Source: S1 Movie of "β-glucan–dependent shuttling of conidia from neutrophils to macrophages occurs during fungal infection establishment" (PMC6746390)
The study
The authors inject fungal spores (conidia) into living zebrafish embryos and film how two kinds of white blood cell, neutrophils and macrophages, interact with them early in infection.

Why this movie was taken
It is part of the basic description, using live Talaromyces marneffei conidia injected into a tail somite at about 52 h post-fertilization; imaging began about 10 min later. Neutrophils express EGFP (green, mpx reporter), macrophages express mCherry (red, mpeg1 reporter) and conidia are stained with calcofluor (blue). It is confocal; z-stacks of about 20-40 slices were taken continuously, about 33 s each on average. Six separate clips (A-F) run one after another, so field, scale and clock change between clips. Scale bar 10 µm in the first clip and 15 µm in the last; a clock in minutes is printed. Clips are paused at moments the authors chose and marked with a white arrow. Whether the printed clock counts from the start of imaging or of the clip is unsure.

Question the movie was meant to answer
Where are individual conidia relative to the neutrophils and macrophages over time, and how do these cells move, change shape and contact each other?

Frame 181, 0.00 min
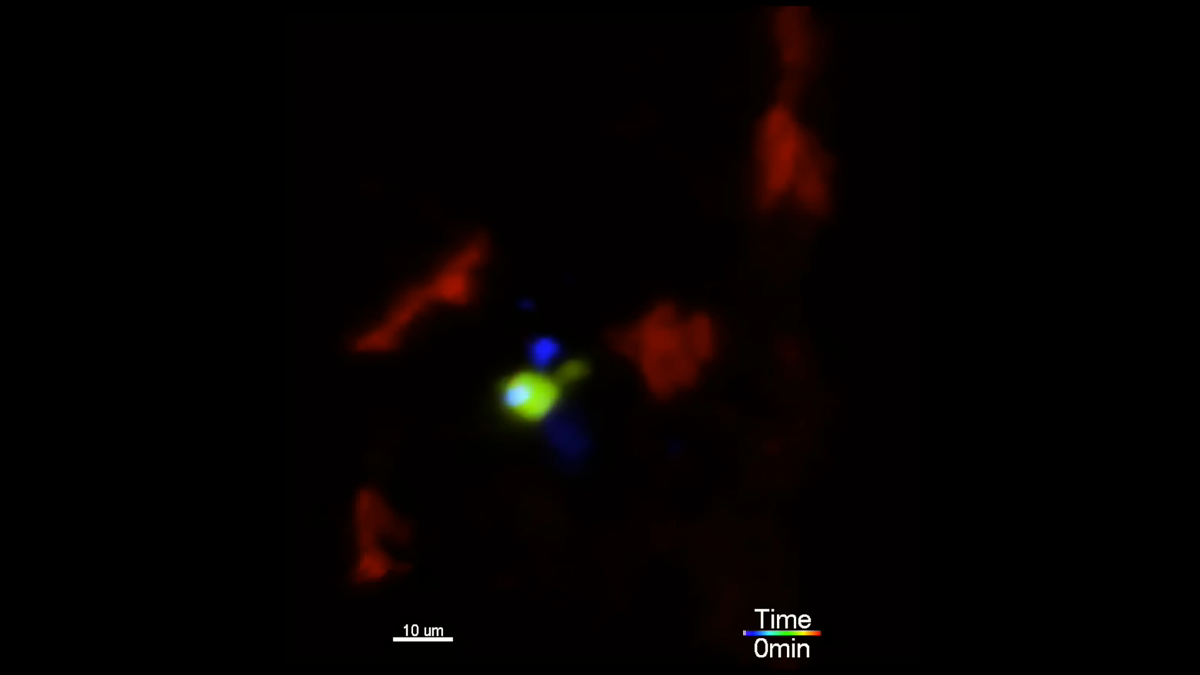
Within minutes of fungal spores entering the tail muscle, the embryo's innate phagocytes are already engaging them, and at least one neutrophil appears to have taken up a conidium. At this age the fish has no working adaptive immunity, so early defence falls to two cell types: neutrophils, fast amoeboid cells reported by mpx-driven EGFP, and macrophages, usually slower and more branched, reported by mpeg1-driven mCherry. Both recognise fungal wall sugars, extend actin-driven membrane around a spore and enclose it in a phagosome. In mammals, *T. marneffei* can survive and grow inside macrophages, so which phagocyte holds a spore matters. Calcofluor binds wall chitin and so tracks the original spore walls, but does not report whether a spore is alive.

Here a compact neutrophil, about 9 µm across, carries a conidium whose calcofluor signal overlaps its EGFP at one edge, probably internalised, although a projection cannot exclude a spore lying above or below. The cell also extends a short process toward a macrophage about 10 µm away. A second conidium sits against or just beside the neutrophil with no clear EGFP around it, and dimmer calcofluor signal lies nearby. Several macrophages surround the group, some elongated, one broad and lobed, none visibly holding a spore. The movie will test how these contacts develop.

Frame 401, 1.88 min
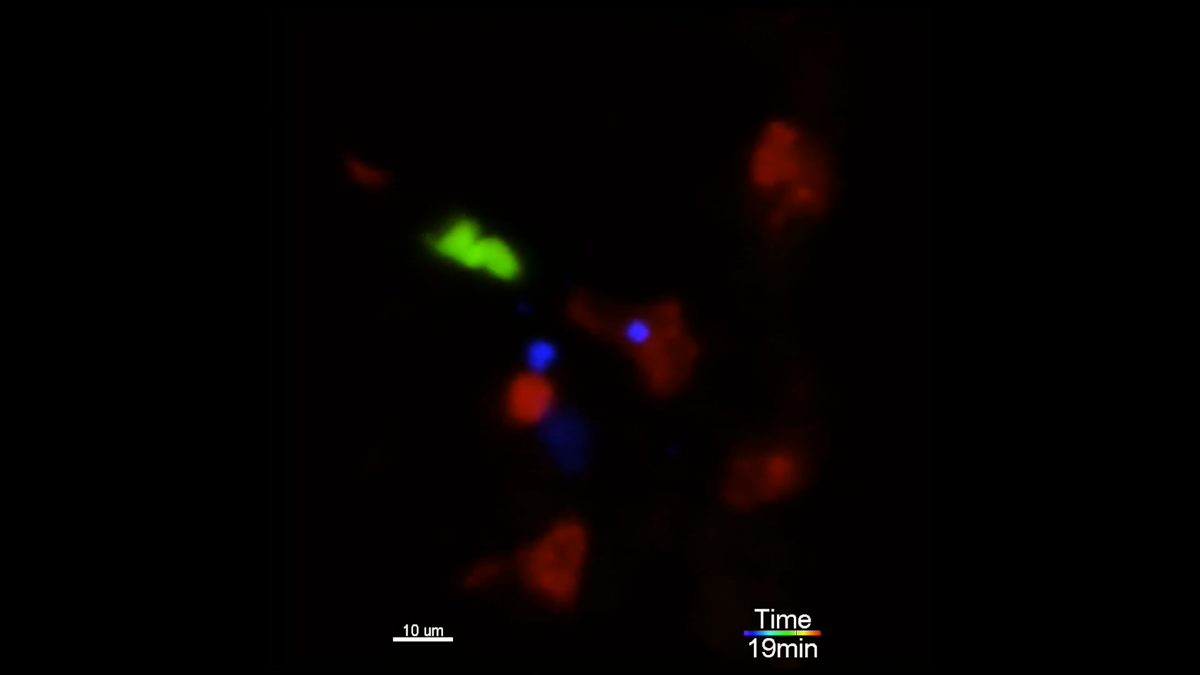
The neutrophil hands its conidium to a macrophage, so the spore changes host cell within about 20 minutes of imaging. The neutrophil first moves toward the broad, lobed macrophage, dragging the spore at its rear edge, and the two cells meet by 3 min and stay together until about 9 min. By 8 to 10 min the spore lies where they meet. By 11 min they have separated and the spore sits at the tip of a macrophage process. It is then drawn in about 10 µm, overlapping the cell body by about 17 min, probably by actin-driven uptake into a phagosome.

The neutrophil crawls away bright and intact, which argues against the macrophage simply eating a dying neutrophil. The spore's rim position during transport weakens my "probably internalised": it may have been surface-bound, or expelled at contact.

The second conidium hardly moves although the neutrophil touches it, so touch alone does not pick up every spore; one spore moving and one staying put cannot show that transfer is selective. An elongated macrophage moves in beside that spore and rounds up without visibly engulfing it.

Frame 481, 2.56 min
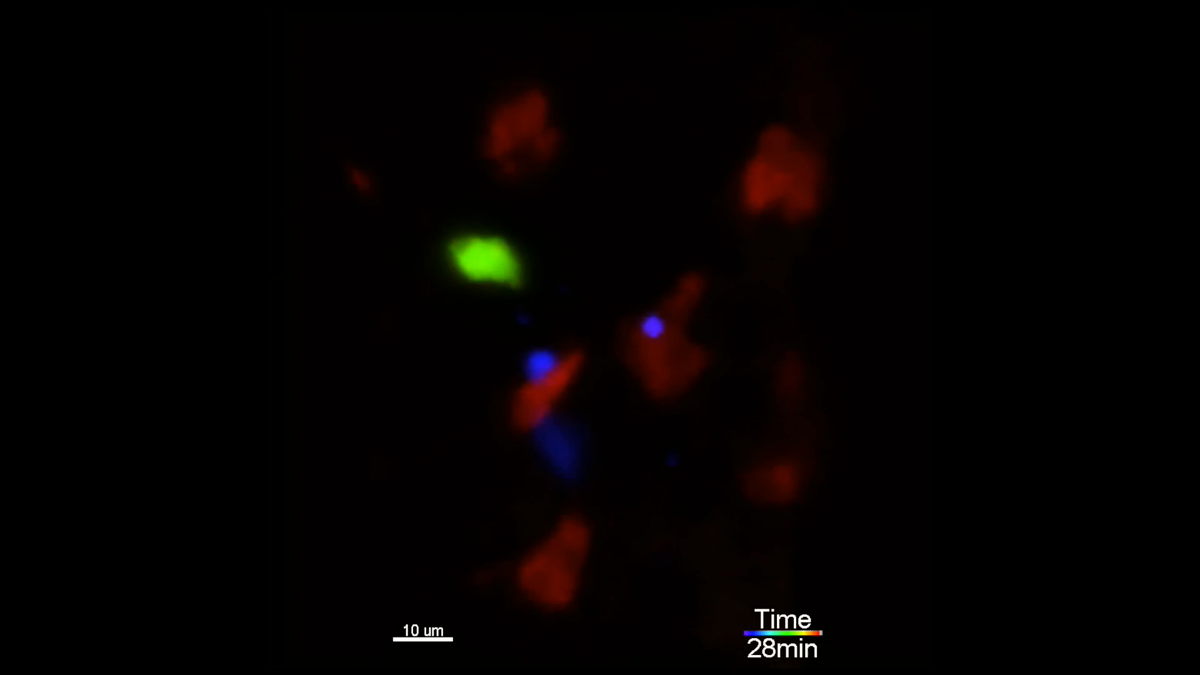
The macrophage keeps the spore it received, so the transfer holds for at least another 9 minutes. It withdraws the process pointing toward the neutrophil and sends out another from a different side. The conidium stays over the cell body throughout while the cell's edge reshapes around it, which favours a spore enclosed in a phagosome over one merely stuck outside, though a projection cannot prove it. Its steady calcofluor signal says nothing about killing.

The donor neutrophil stays bright and keeps changing shape, but barely travels and becomes more compact. A slender macrophage extends to its edge at 22 to 24 min, then pulls back without any spore visibly changing hands, so contact alone does not produce transfer. Another macrophage enters the area and stops nearby, perhaps drawn by local chemoattractants.

Beside the second conidium, the rounded macrophage elongates again and slides along the spore, overlapping only its edge. It appears to be probing without completing uptake.

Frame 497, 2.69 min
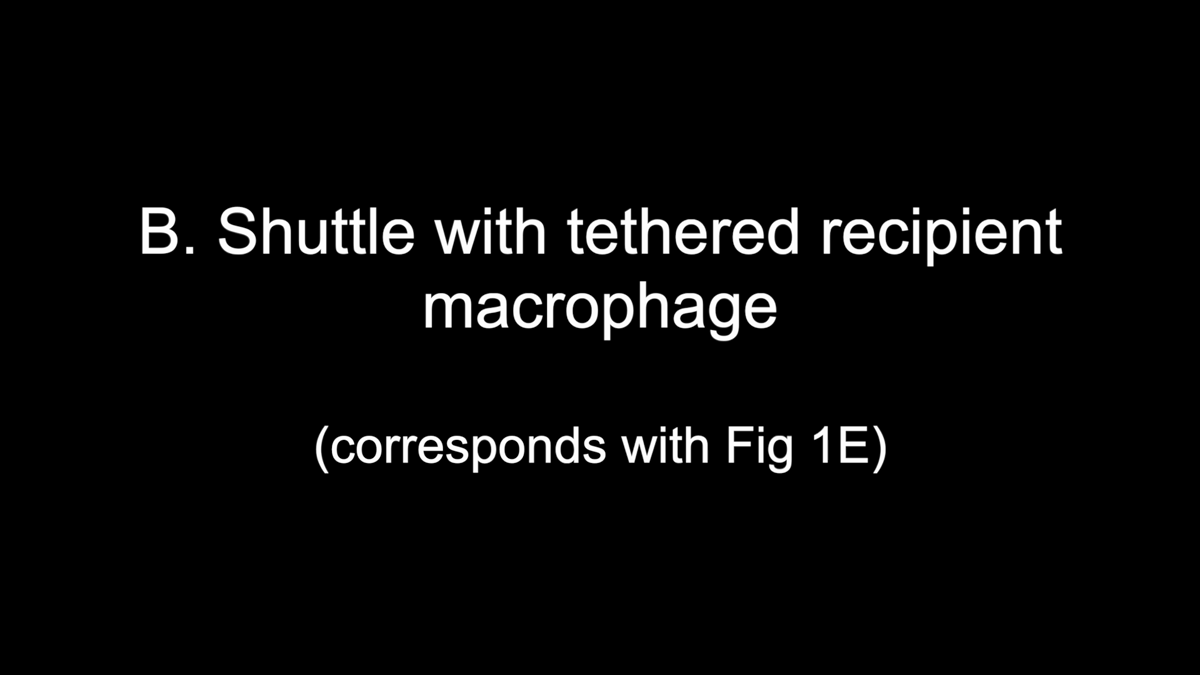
No cells are visible in this interval: the first encounter ends at 28 min with the spore still over its recipient macrophage and the donor neutrophil intact several cell widths away, and a title introduces a second encounter. The authors call the event a "shuttle", which matches the neutrophil-to-macrophage handover already seen, and say that the next recipient is "tethered".

That word probably means a thin strand of membrane or cytoplasm joins the macrophage to the neutrophil. A strand could hold the two cells together long enough for the spore to pass, or it could be stretched out as they pull apart. Its timing relative to the spore's movement, and whether it carries EGFP or mCherry, would help separate these.

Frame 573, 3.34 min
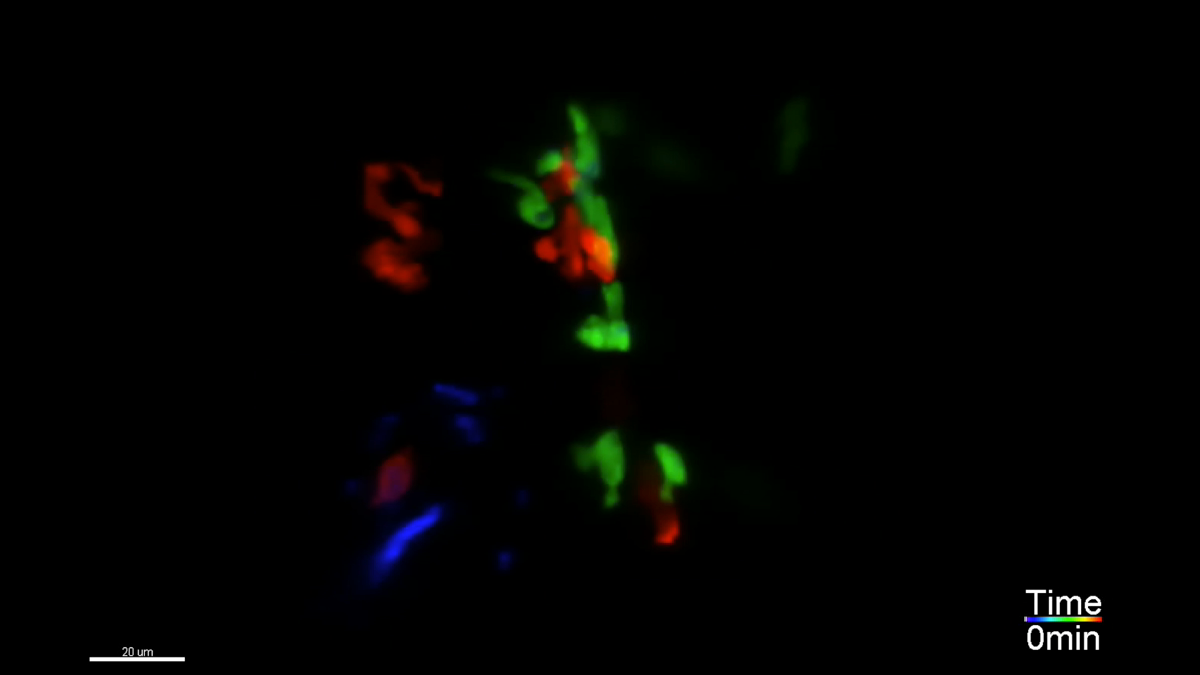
The second encounter opens with neutrophils and macrophages already packed together, so contacts that could pass a spore exist from its first time point. Several neutrophils and at least one lobed macrophage form a tight group, with more phagocytes continuing the line over roughly 90 µm. That alignment probably reflects cells following a tissue boundary, such as the edge between muscle segments. EGFP and mCherry overlap where one macrophage presses against an elongated neutrophil; close apposition or stacking in depth would explain this as well as material exchange.

Faint calcofluor spots within some neutrophils may be conidia. The brightest calcofluor lies away from the cluster, in streaks up to about 20 µm long, far larger than a single conidium; these may be clumped spores or stained tissue. A lone macrophage there overlaps calcofluor and may have taken up spores. One neutrophil trails a thin EGFP-positive process, but it does not visibly join a macrophage, so no tether is evident yet.

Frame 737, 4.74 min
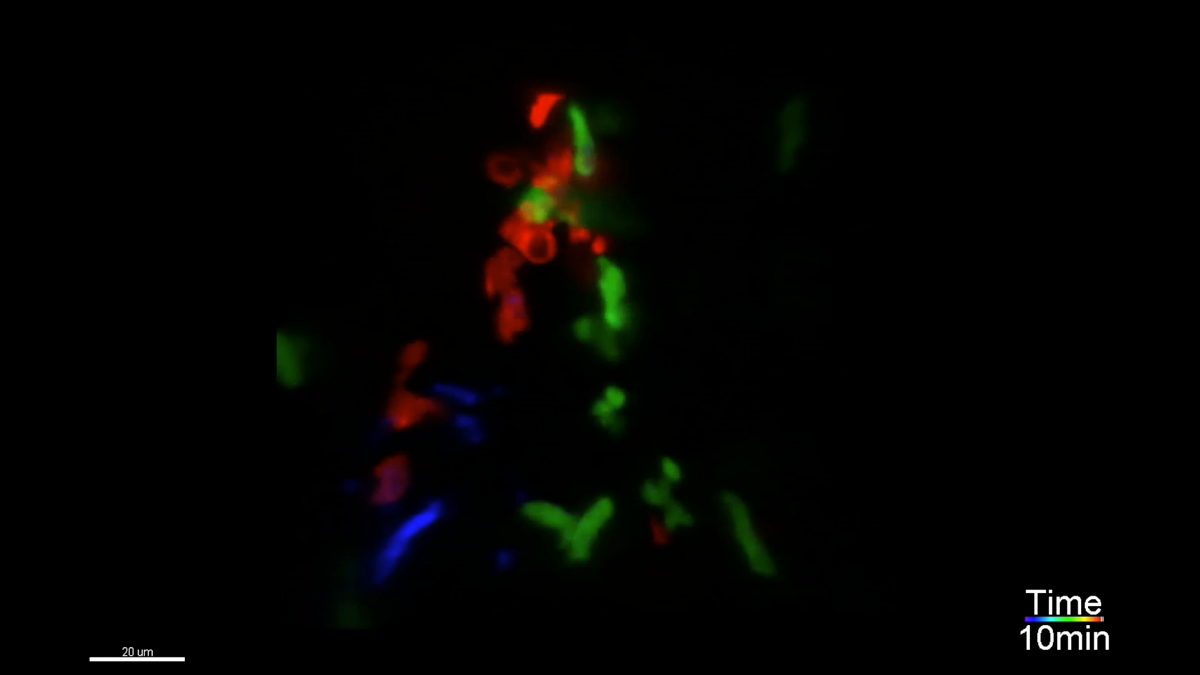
A second spore passes from neutrophil to macrophage, and this time the tether is visible. To 3 min the conidium lies within a neutrophil's EGFP. By 5 min a macrophage overlaps that neutrophil's edge, with the spore in the shared zone. At 7 to 8 min the macrophage body has drawn away while its tip, holding the spore, remains at the neutrophil, stretching a process roughly 15 µm long. In the next stack, with the clock still at 8 min, the process has snapped back and calcofluor has jumped about 13 µm to the macrophage body, where it stays to 10 min. Little EGFP is left at the spore. A dim EGFP-positive cell remains where the tip let go, but it overlaps a brighter neutrophil, so which of them was the donor is unsure.

The strand carries mostly mCherry, so it is probably macrophage cytoplasm, pulled out because its grip on the spore, or spore-to-neutrophil adhesion, outlasts the broader contact. So sudden a recoil suggests a process under tension, and actomyosin contraction could then pull the spore free. A fainter calcofluor spot farther back along the process may be another conidium.

Other macrophages converge on the upper neutrophils, one of which keeps its calcofluor spot. One macrophage there forms an mCherry ring around a dark centre, perhaps a large vacuole.

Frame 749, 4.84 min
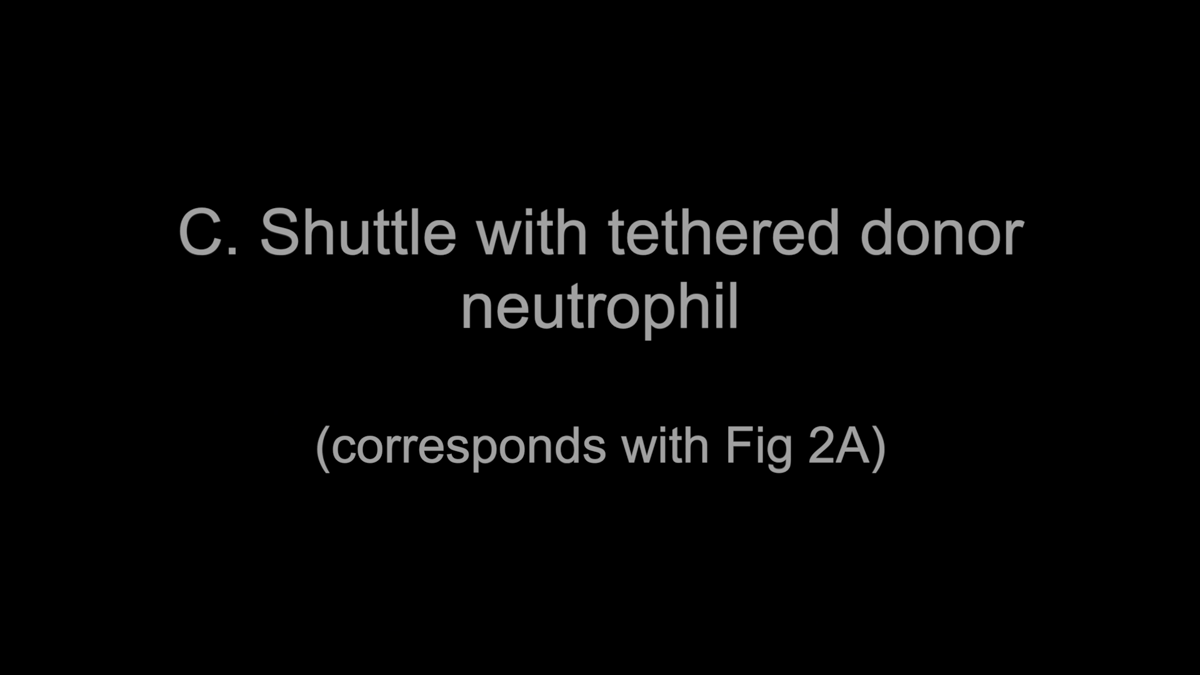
No cells are visible in this interval. The second encounter ends at 10 min with calcofluor over the recipient macrophage and the nearby neutrophils separate from it, about two minutes after the strand recoiled, so that clip stops too soon to show whether the macrophage keeps its spore for long.

A title now introduces a third shuttle in which the donor neutrophil is the "tethered" cell. The earlier label named the recipient, which fits the mainly mCherry strand seen there. If the wording follows which cell is stretched, the strand should now carry EGFP, perhaps a neutrophil's trailing tail (uropod) still held at the macrophage while its front crawls on. That would suggest the adhesion sits at the spore or the cell contact, and that whichever cell pulls away is drawn out. The spore's position along the strand, and whether it moves before or after the strand gives way, should test this.

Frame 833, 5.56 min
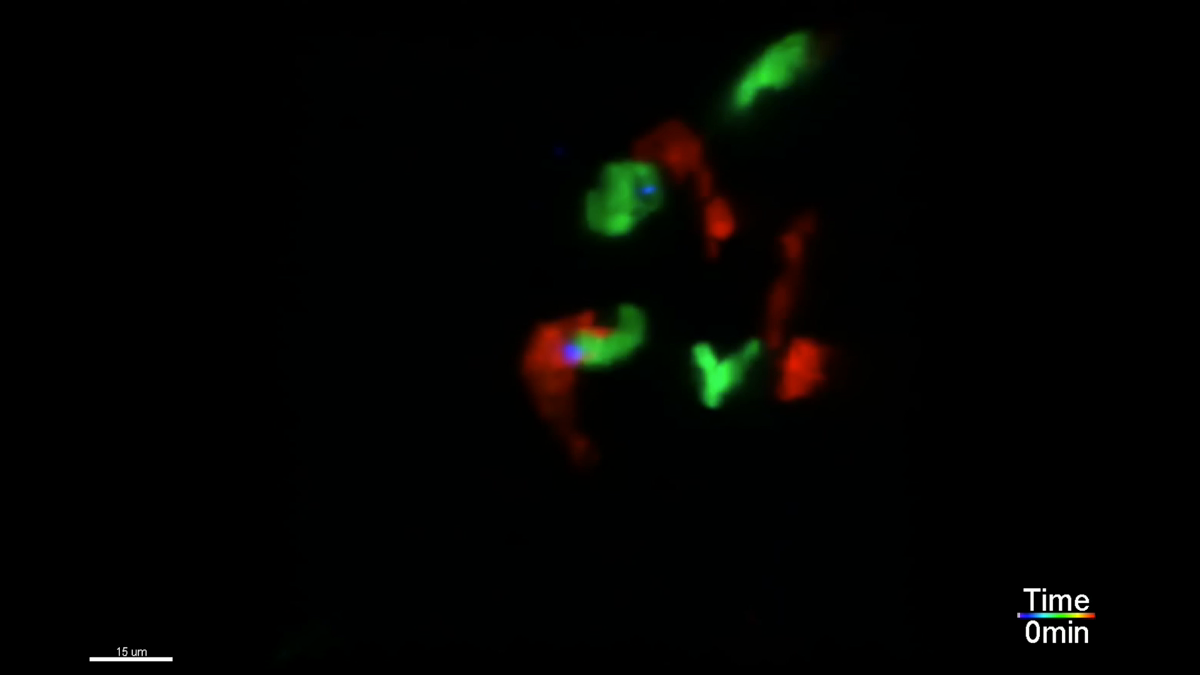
The third encounter opens with a neutrophil and a macrophage already holding a spore between them, so the first time point may catch a handover about to begin or already under way. A curved neutrophil, about 15 µm long, has a conidium at one end, exactly where it meets a larger macrophage whose mCherry-positive body and short arm wrap that end. The spore overlaps the edges of both cells, so which one encloses it cannot be read from a projection. As in the earlier transfers, the spore lies at the neutrophil's edge. If that end is the uropod, the cell could crawl away and be stretched, but its direction is not yet known, and no EGFP-positive strand is visible.

Nearby, a rounded neutrophil overlaps a smaller calcofluor spot, probably an internalised conidium, on the side facing a second macrophage; it offers a useful comparison. A forked neutrophil, probably extending two pseudopods, lies close to other macrophages without any visible spore.

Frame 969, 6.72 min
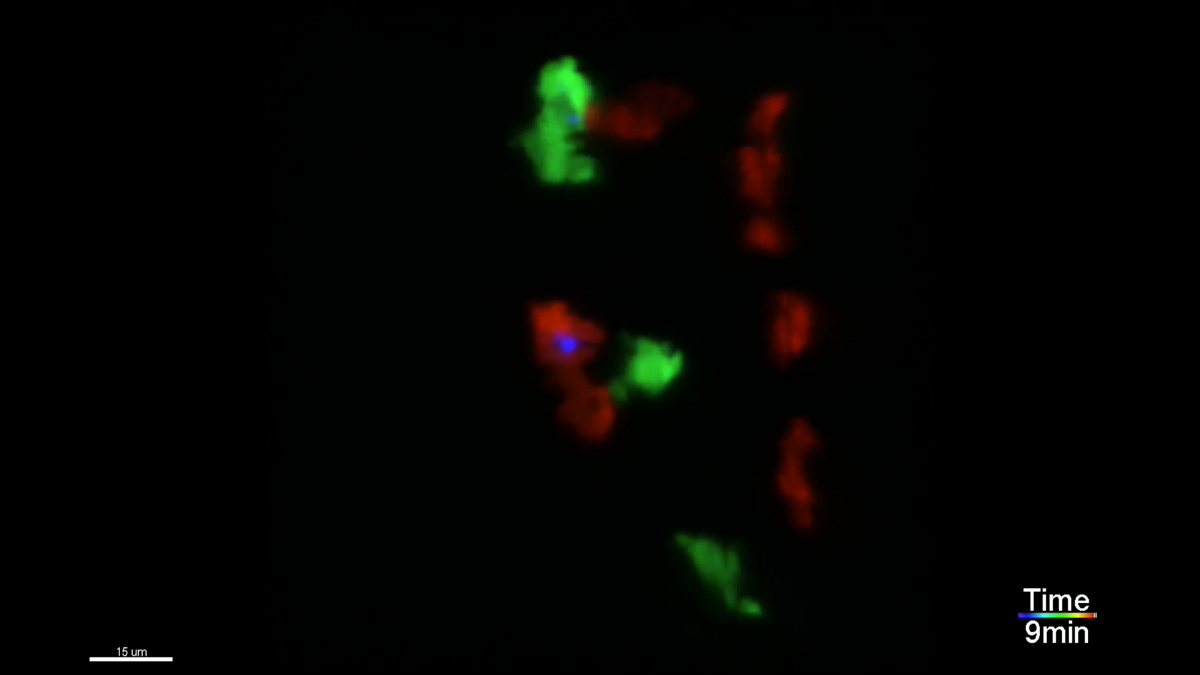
The third spore passes to the macrophage before the two cells part, and this time the tether is neutrophil cytoplasm. The conidium lies over the macrophage body by about 1 min, and by 2 min the neutrophil has shifted away, leaving a curved EGFP-positive tail that runs into a macrophage arm and ends near the spore. This matches the prediction from the "tethered" donor label: the tail is probably a uropod held by adhesion near the spore, with macrophage membrane wrapped around it.

The connection persists at 5 min. By 6 min EGFP has gone from the arm, which the macrophage draws in while it keeps the spore, so the neutrophil may have withdrawn its tail, or a pinched-off fragment may have been quenched in an acid phagosome.

The donor then stretches out to more than 20 µm, crawls away and by 9 min lies against the comparison neutrophil, bright and with no visible spore of its own before they meet. The neutrophil touching the recipient macrophage at 6 and 9 min is a newcomer that crawled in from outside the group. The comparison neutrophil keeps its spore even when a macrophage touches it from 7 min.

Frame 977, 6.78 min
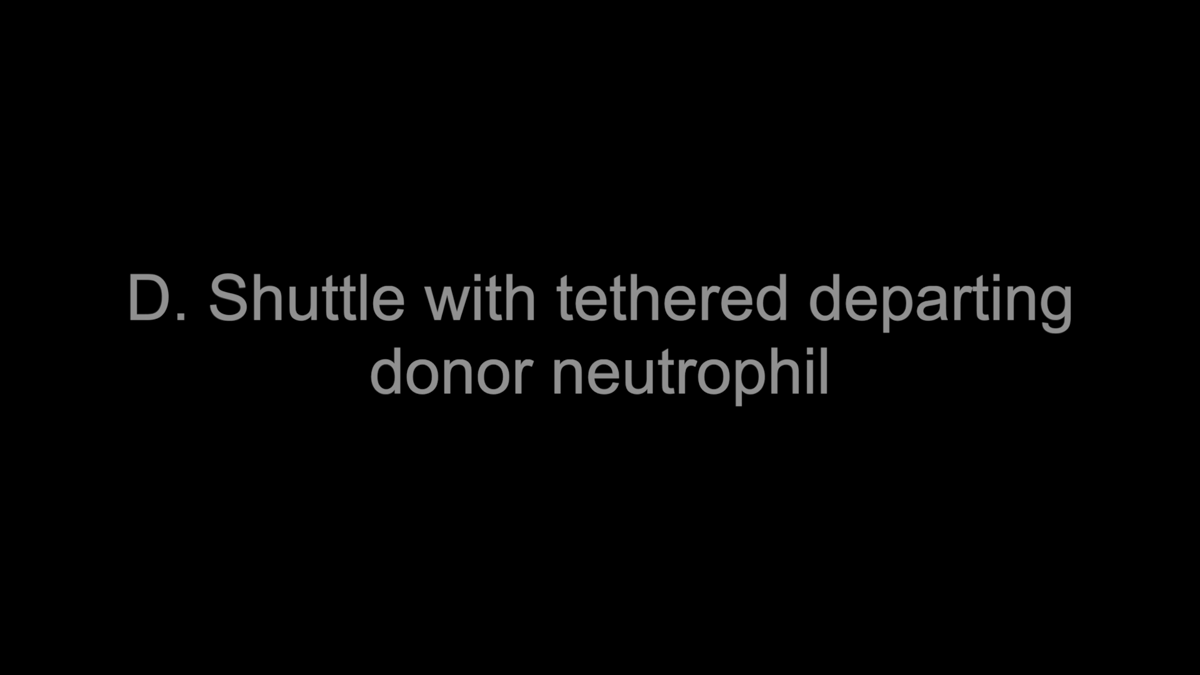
No cells are visible in this interval. The third encounter ends at 9 min with the conidium still over its recipient macrophage. The comparison neutrophil also keeps its spore, which lies close to where a macrophage touches it, so the clip stops too soon to exclude a later handover there.

A title introduces a fourth shuttle, again with a tethered donor, now described as "departing". A crawling neutrophil normally pulls in its uropod by myosin contraction, so a lasting tail would mean that adhesion at the macrophage or spore resists that pull. If the spore has already crossed when the tail stretches, the tether is probably leftover adhesion from the handover; if it still lies along the strand, the strand may be part of the transfer. Whether EGFP stays with the macrophage after the strand gives way would separate a torn fragment from clean withdrawal.

